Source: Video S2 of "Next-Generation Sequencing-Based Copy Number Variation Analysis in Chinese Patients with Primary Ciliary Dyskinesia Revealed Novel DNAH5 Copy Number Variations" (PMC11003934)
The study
The authors examine Chinese patients with suspected primary ciliary dyskinesia, an inherited disorder of motile cilia, combining genetic analysis with tests of ciliary structure and function. DNAH5 encodes a heavy chain of the outer dynein arm, a motor that helps cilia bend.

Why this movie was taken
It is part of the high-speed video microscopy of nasal cilia. The tissue comes from an adult man of family 2, Patient 2 or his brother Patient 3 (the text does not say which); both carry homozygous deletions in DNAH5. Nasal tissue was collected with a Rhino-Probe, suspended in L-15 medium and viewed under differential interference contrast with a 63x oil objective. Single greyscale panel, with no fluorescent marker. Recorded at 200 frames/s at 25 °C; it is not stated whether the file keeps every frame. No clock or scale bar is visible in the frames supplied. Companion videos show another patient and a healthy control.

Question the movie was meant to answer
What is the motility of the nasal cilia in this patient?

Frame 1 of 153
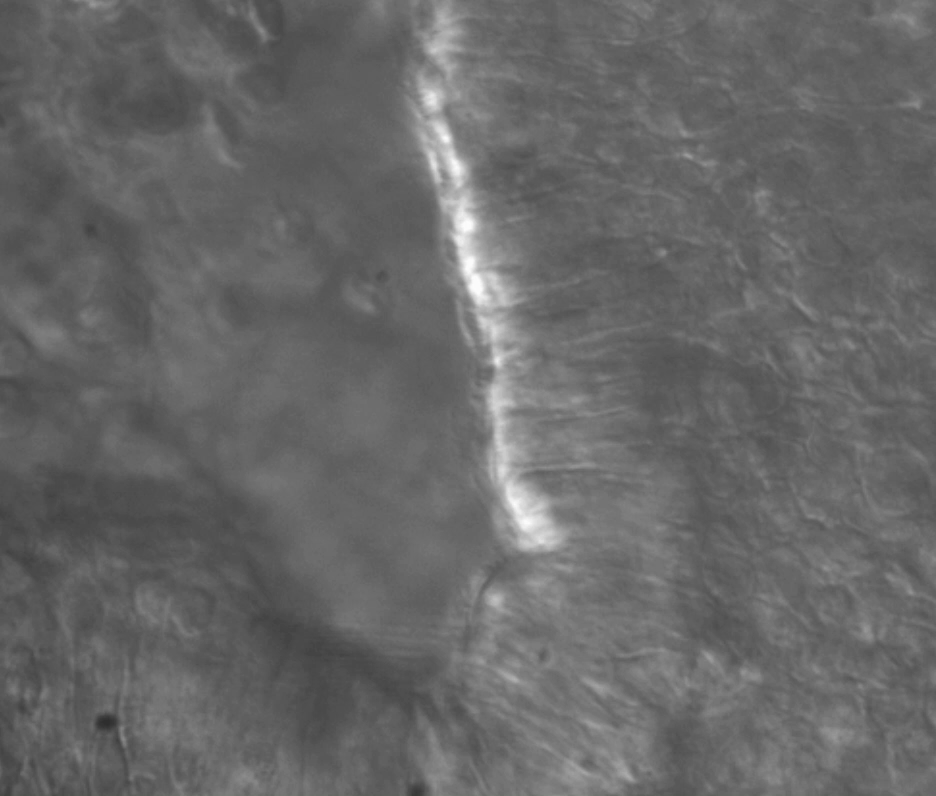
This is a piece of nasal lining in which ciliated columnar cells, packed side by side, normally each carry hundreds of motile cilia on the surface facing the airway. Inside each cilium, dynein motors slide neighbouring microtubule doublets, and because the doublets are anchored, sliding becomes bending. Coordinated beating then drives mucus across the epithelium. Outer dynein arms supply most of the power and set beat frequency. DNAH5 is one of their heavy chains, and its loss in other patients removes these arms and leaves cilia immotile (PMC13256310, PMC12310455), so the experiment asks how much movement remains here.

The epithelium is intact enough to hold a long, continuous edge against a smooth, probably fluid-filled space. Fine, nearly parallel striations run from that edge into the tissue and turn oblique where it bends below. They are most likely the sides of the tall columnar cells, because the companion healthy clip has similar striations behind its apical surface and cilia only on the fluid side. The cilia should therefore lie in the bright border or just outside it. The rounded outlines deeper in the tissue are probably cell bodies.

The border is sharp, but a short exposure would also freeze beating cilia, so one frame cannot establish stasis. If all frames were kept, the clip spans about 0.8 s, enough for several beats at healthy frequencies.

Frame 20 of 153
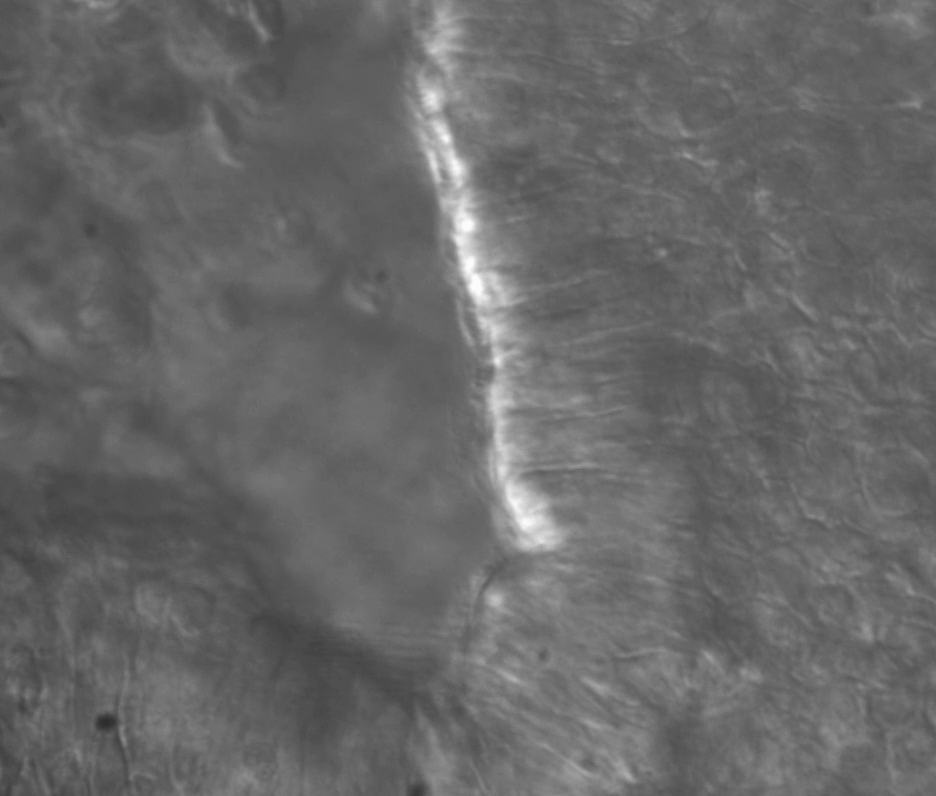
The cilia of the border make no visible power or recovery stroke over this interval. The striations behind it keep their spacing, tilt and curvature, the bright apical-looking border keeps its outline, and no bending wave passes from cell to cell. If every frame was kept, about 95 ms has elapsed. Healthy nasal cilia at room temperature beat at about 12 per second (PMC8305583), roughly 65-115 ms per beat, so they would have swept through most or all of a cycle.

The real interval may be longer. In the companion healthy clip a beat takes only 4-5 frames, which at 200 frames/s would mean an implausible 44 beats per second, so that file probably skips frames and this one may too. That would only lengthen the stillness.

This favours immotile or nearly immotile cilia, as expected if loss of DNAH5 prevents outer arms from assembling and the remaining inner arms cannot drive a full bend. A small flicker remains possible, as does a pause between slow beats. Deep in the tissue, a faint, ring-edged blurred patch shifts slightly; its position far from the border argues against its being part of the ciliary row.

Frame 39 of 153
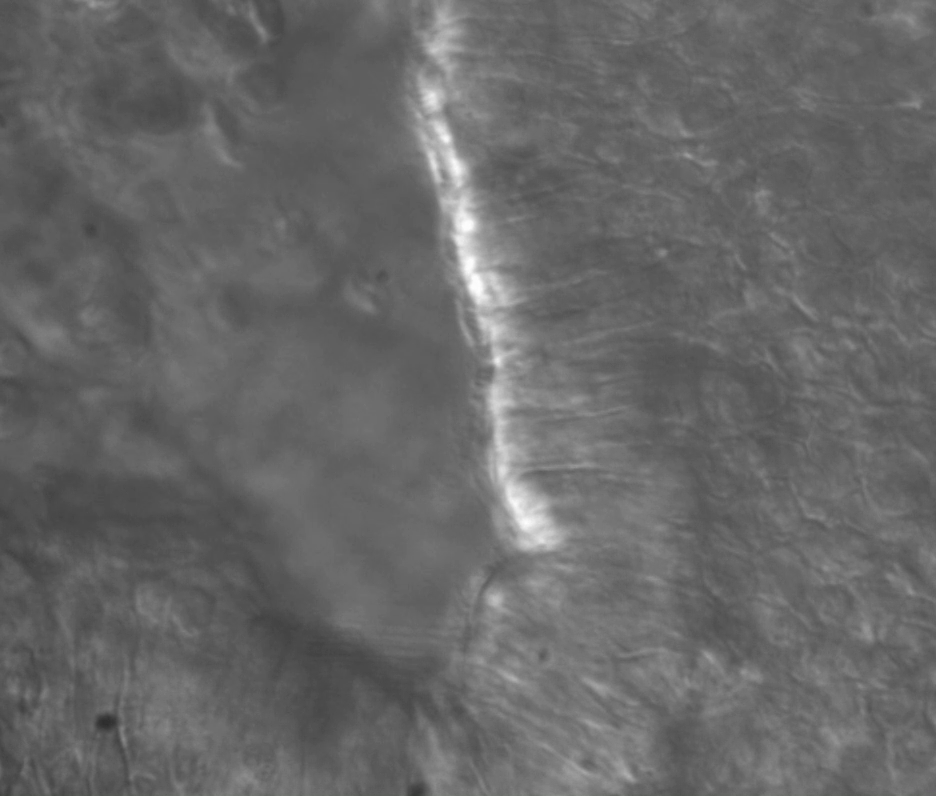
The cilia still show no beat, and the stillness now covers about 190 ms from the start if every frame was kept, about two full cycles at healthy room-temperature rates. The border and the striations behind it hold their positions through the interval, and the intermediate views are close enough together that a healthy-speed stroke should not be hidden by returning to the same pose. A pause also becomes less likely, because many neighbouring cells would have to pause together.

The small dark specks beside the border cannot report on flow: the same specks recur at matching places in the companion healthy clip, so they are marks in the optics. The one thing that moves is the blurred patch deep in the tissue, which slides about half a cilium's length roughly parallel to the border and away from its bent end. It is probably a loose cell or fragment drifting above or below the plane of focus.

The still border fits outer-arm loss leaving too little dynein force to bend the axoneme. Stillness alone cannot separate that from cilia damaged or lost during sampling, and a faint flicker at the tips could go unresolved.

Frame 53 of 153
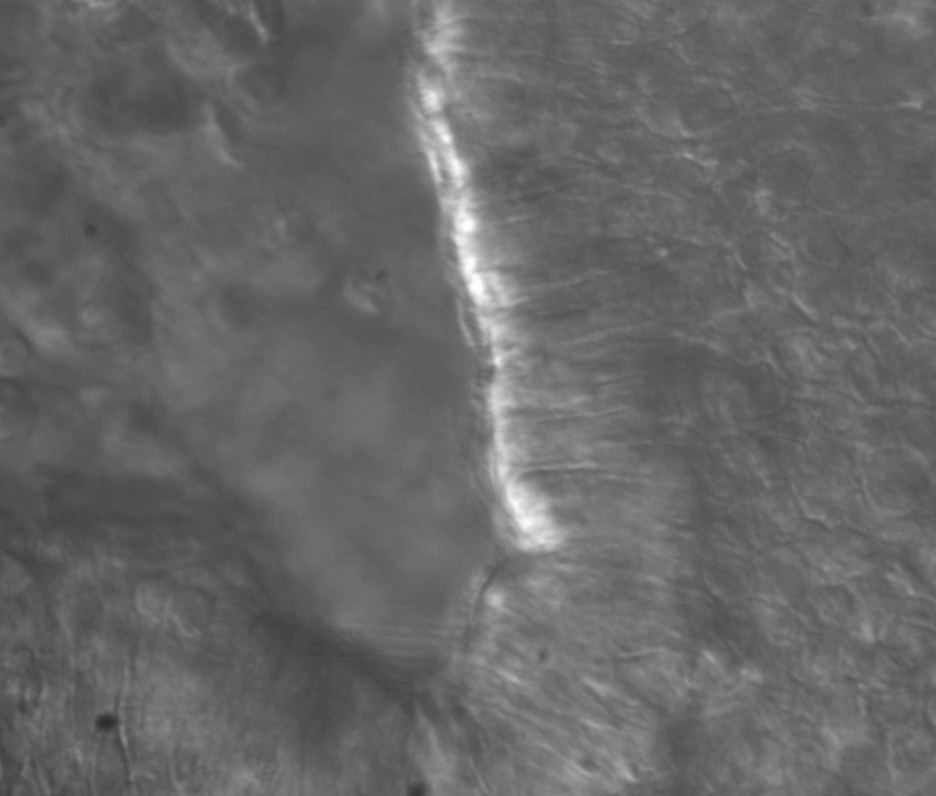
The cilia still produce no visible stroke, and the stillness now spans about 260 ms from the start if every frame was kept, enough for one full cycle even at about 4 beats per second. Slow but full-amplitude beating is therefore less likely, although a very slow beat or a small tip flicker is not excluded.

The surrounding tissue adds evidence that does not depend on deciding exactly where the cilia lie. Vigorously beating cilia often rock a detached strip of epithelium, yet the apical-looking border and the striations behind it keep their places. The blurred patch deep in the tissue keeps sliding the same way, by nearly another half of a cilium's length. Such one-way travel suits something carried by slow drift of the fluid above or below the tissue, and differs from the back-and-forth sweep of a beating cilium.

Probably the axonemes lack the outer-arm force needed to start a bend, but the frames show only the missing motion, not the missing motors.

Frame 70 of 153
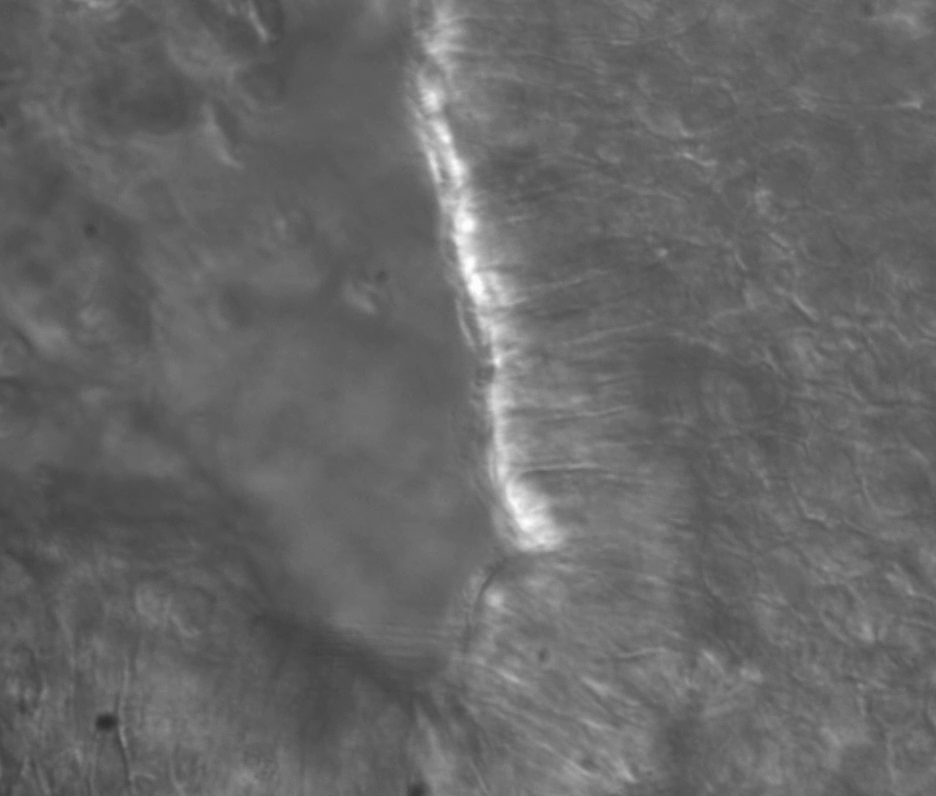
The cilia remain without a visible beat, extending the stillness to about 345 ms if every frame was kept, a full cycle even at about 3 beats per second. The apical-looking border, including its thicker lower end, keeps its shape. Closely spaced views show no intermediate pose, so a healthy-speed stroke is unlikely to have slipped between them.

The degree of stillness bears on the motors that should remain. In the alga Chlamydomonas, mutants lacking outer arms still swim, slowly and jerkily (PMC5349678); human airway cilia without DNAH5 can be wholly immotile (PMC13256310). In cultured cilia from other DNAH5 patients, some axonemes had inner-arm defects as well (PMC12310455), so the inner arms here may be present but too weak, or partly missing. Cilia this still could not propel mucus, though clearance is not tested in this clip, and a faint tip flicker remains possible.

The drifting patch deep in the tissue covers about one cilium's length in this interval and begins to overlap a rounded profile, probably a cell body, that itself stays in place.

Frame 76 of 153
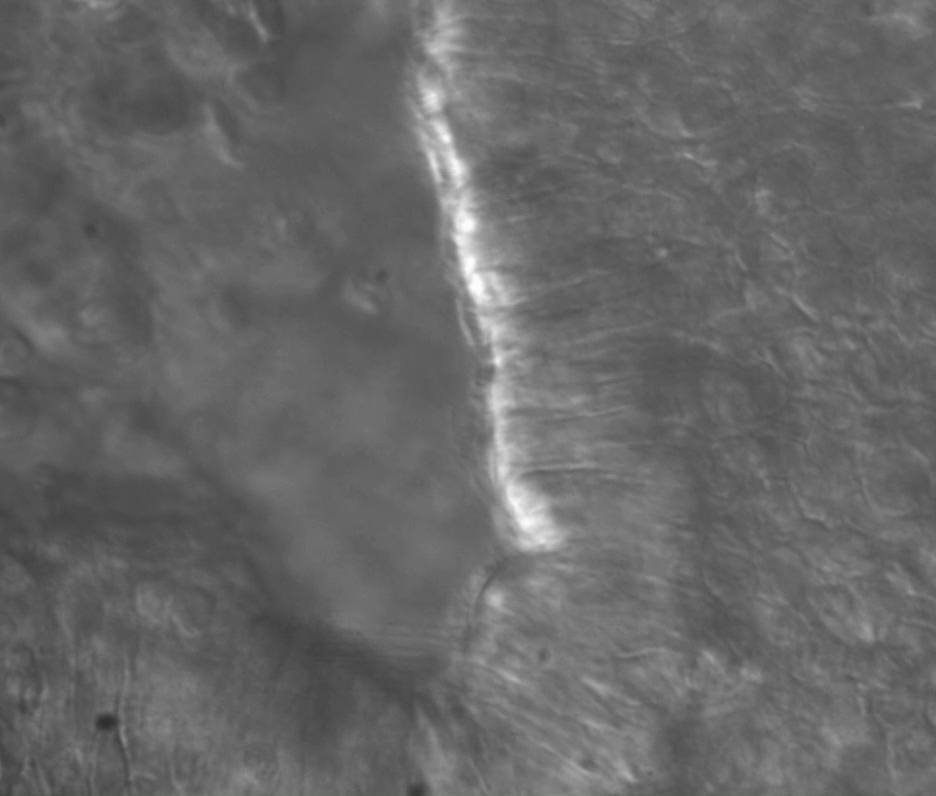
The cilia still make no stroke, and this stretch tests for rapid flicker because consecutive frames would be about 5 ms apart if none was dropped. Over those 30 ms, a healthy cilium would complete a quarter to nearly half of its beat, moving its tip progressively from frame to frame. Here the thick lower end of the border and the striations behind it hold their positions. The faint brightness flicker along the border is largely a tiny tremor shared with tissue far away, so most of it is vibration rather than ciliary movement.

A stiff, small-amplitude twitch is the movement sometimes left in other patients lacking outer arms, probably because inner arms can start some sliding but cannot build it into a propagating bend. No such twitch stands out, and a rhythmic movement shared by the cilia should show even at about a hundredth of a cilium's length. That favours static cilia over flickering ones. An uncoordinated twitch confined to the tips could still be hidden within the bright border, where individual cilia are not resolved.

Deeper in the tissue, the rounded profile starts to brighten as the drifting patch lies across it.

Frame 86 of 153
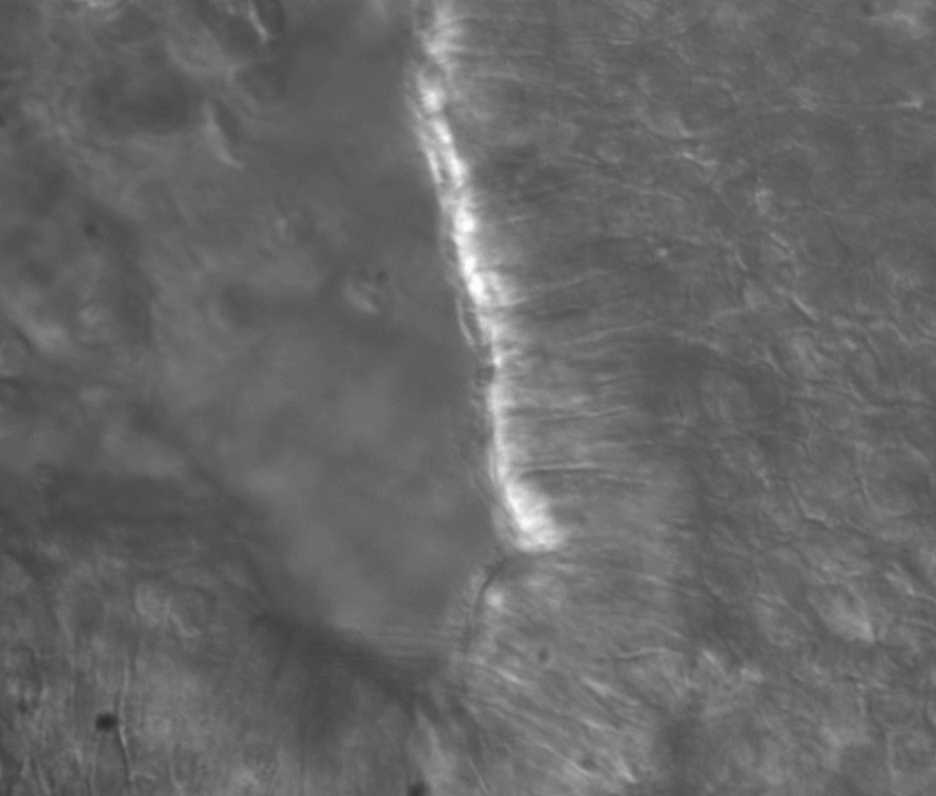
The cilia along the border still make no stroke over these 10 frames, about 50 ms if none was dropped. The thick lower end of the border and the striations behind it hold their positions, extending the stillness to about 425 ms from the start.

The one clear change lies deeper in the tissue, where the rounded profile, probably a cell body, loses some of its internal streaks and becomes brighter and more even. Its outline and neighbours stay in place, which argues against tissue rocking or a general focus shift. The timing explains it: the blurred patch that has been drifting along the tissue now lies over this profile, so its brightness adds to the cell's own texture. The patch's own contrast also grows, probably because it nears the plane of focus or turns. The change is a steady rise rather than a rhythmic flicker, so it does not count as residual ciliary motility, and the border cilia still look static.

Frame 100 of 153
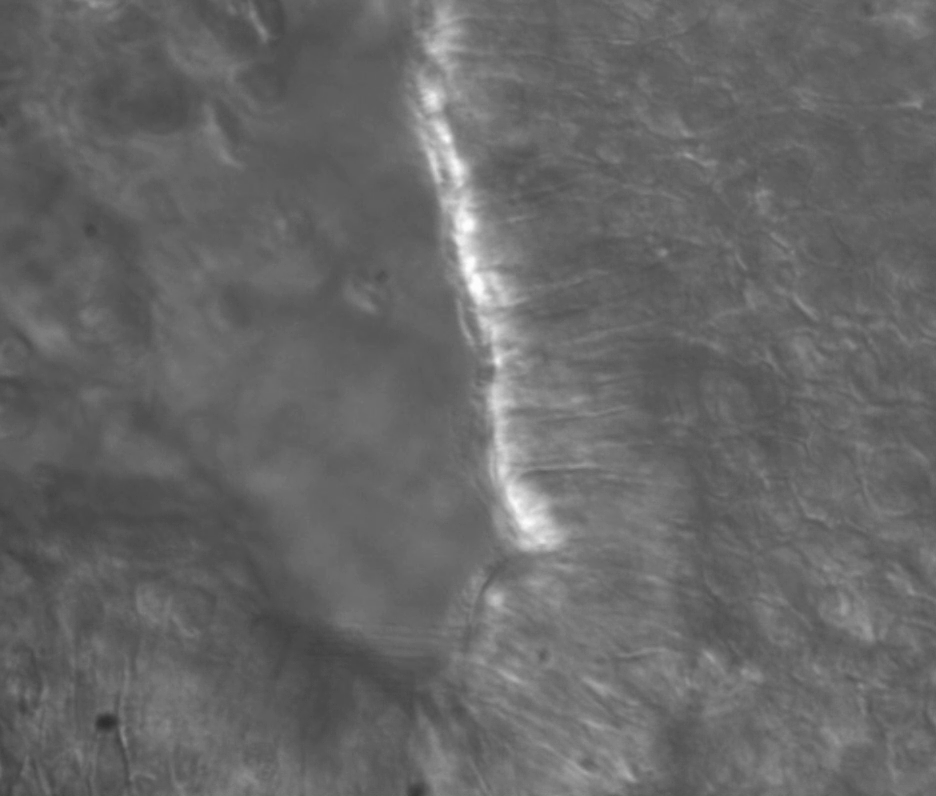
The cilia along the border still make no stroke, and their stillness now spans about 495 ms if every frame was kept. The thick lower end and the striations behind it stay in place, so a static row remains the best reading there.

Deeper in the tissue, the drifting patch stays bright over the rounded profile, while its even brightness gives way to a curved streak within a ring-like outline; the neighbouring cells hold still. Its onward travel has slowed to less than half its earlier pace. Organelle transport, typically about a micrometre per second, could not have carried anything the couple of cilium lengths this patch has covered since the start, unless many frames were dropped. A loose cell or fragment drifting and slowly turning out of the focal plane fits better. A patch of beating cilia does not, because it would stay rooted and return to the same poses, and the brightness over this spot has risen and levelled off with no rhythm.

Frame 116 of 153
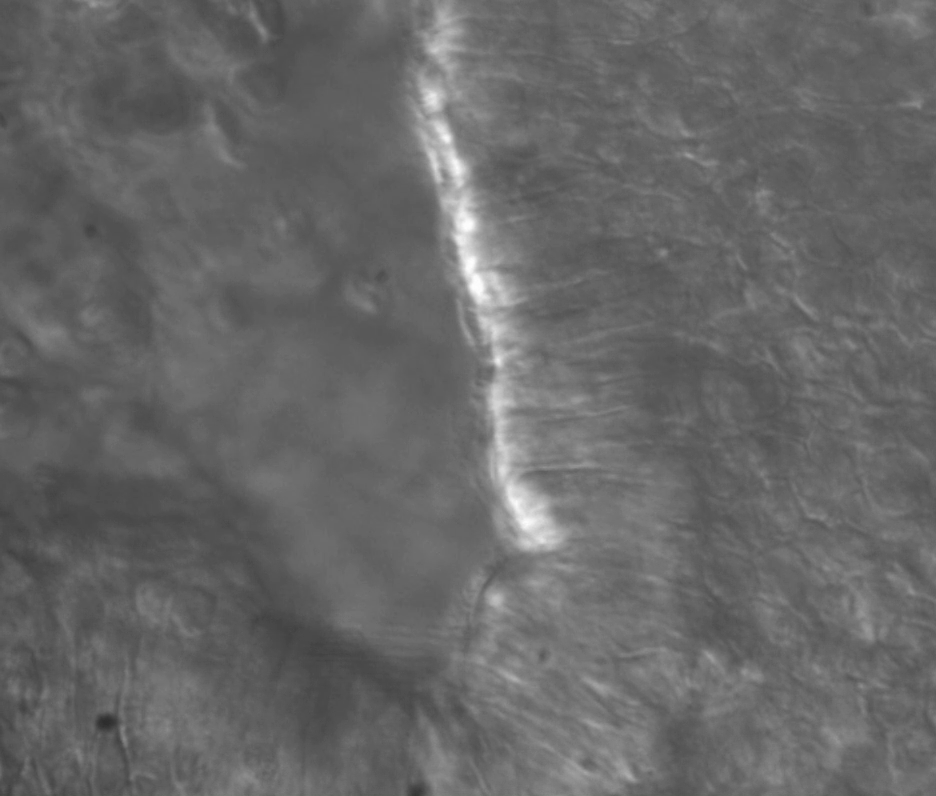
The border cilia still make no stroke, extending the stillness to about 575 ms if every frame was kept. The thick lower end of the border and the striations behind it keep their positions, so the lining still behaves as though its axonemes cannot build a bend.

Deeper in the tissue, the rounded profile changes again: its ring-like outline and curved streak give way to a narrow dark line beside a paler band, while its neighbours hold still. The paler band lies on the side of the profile farther from the border, because the drifting patch is now moving on that way and uncovering the cell beneath. The patch's brightness falls gradually as it goes. Brownian jostling of granules inside one cell would keep the change in place and give it no direction, so drift of a loose body across the field remains the better explanation. What moves the fluid is not visible; settling or residual flow in the chamber would do it, and cilia beating outside the field cannot be excluded.

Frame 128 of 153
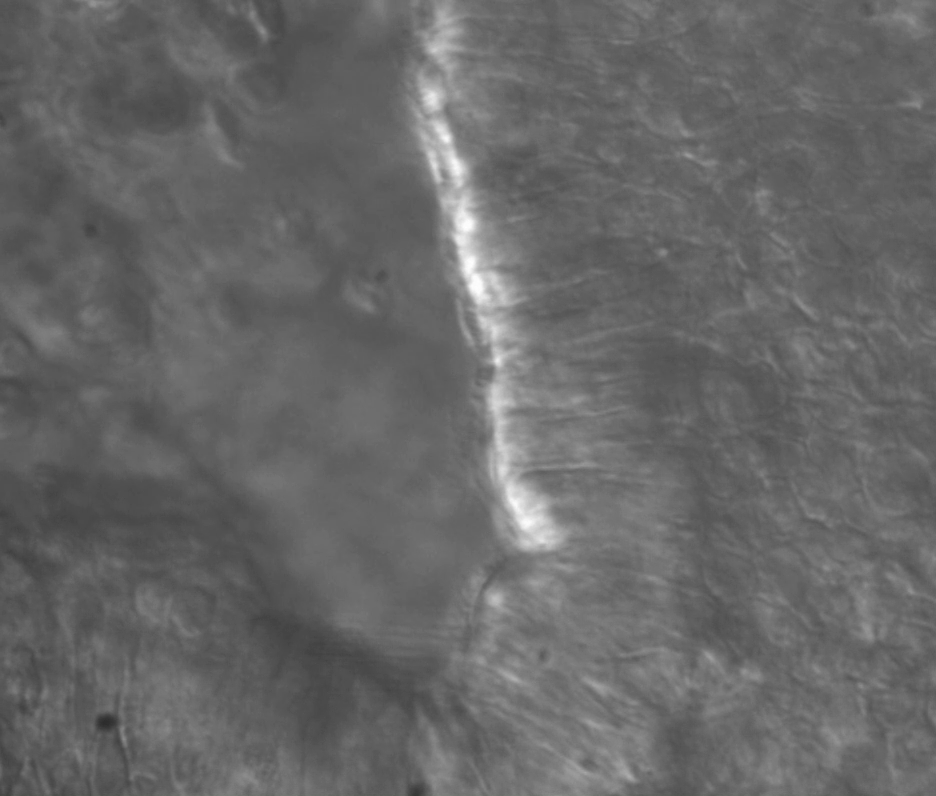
The border cilia still make no stroke, so their stillness now spans about 635 ms if every frame was kept, a full cycle even at about 1.6 beats per second. That leaves little room for slow rhythmic beating and keeps failed bend generation, as expected without outer-arm force, the leading explanation.

Deeper in the tissue, the rounded profile loses its narrow dark line and returns toward its own even texture, while a pale band remains beside it on the side farther from the border. This is the drifting patch leaving the cell: the cell itself has not moved or visibly changed shape. The spot shows no back-and-forth stroke and does not return to an earlier bright pose, which weighs further against a hidden ciliary patch.

The moving patch also shows that fluid or loose material somewhere above or below the tissue is free to drift while the border cilia stay still, so the stillness is not simply a frozen or repeated picture.

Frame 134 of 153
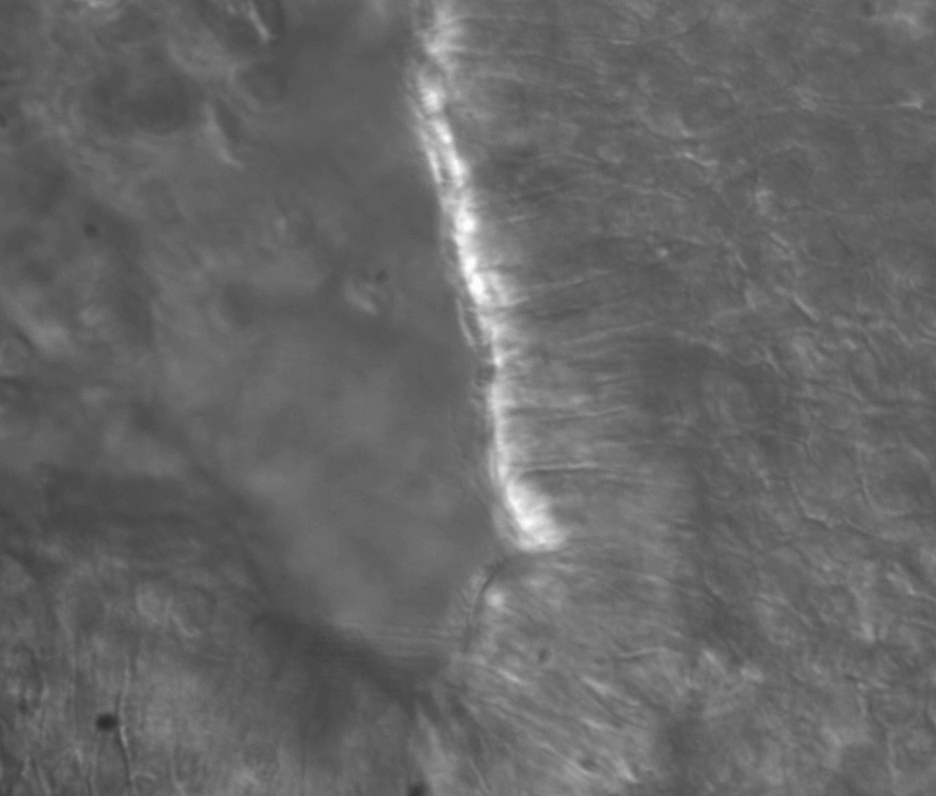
The border cilia again make no stroke over these 30 ms or so, bringing the stillness to about 665 ms if every frame was kept. A thin strand lies against the fluid-side face of the bright border, separated from the brightest line by roughly half to two-thirds of a cilium's length, and it keeps its curve and its gap throughout. If it is a cilium or a bundle of cilia lying along the surface, which its position suggests but does not prove, even a small twitch should change that gap. Its stillness therefore makes a twitch hidden in the border somewhat less likely, at least at this place.

The pale band beside the deeper rounded profile shifts a little farther in the same direction as before, with no stroke, as the drifting patch keeps moving off. It adds no evidence of motor activity. Axonemes unable to start a visible bend, probably for want of outer-arm force, remain the leading explanation.

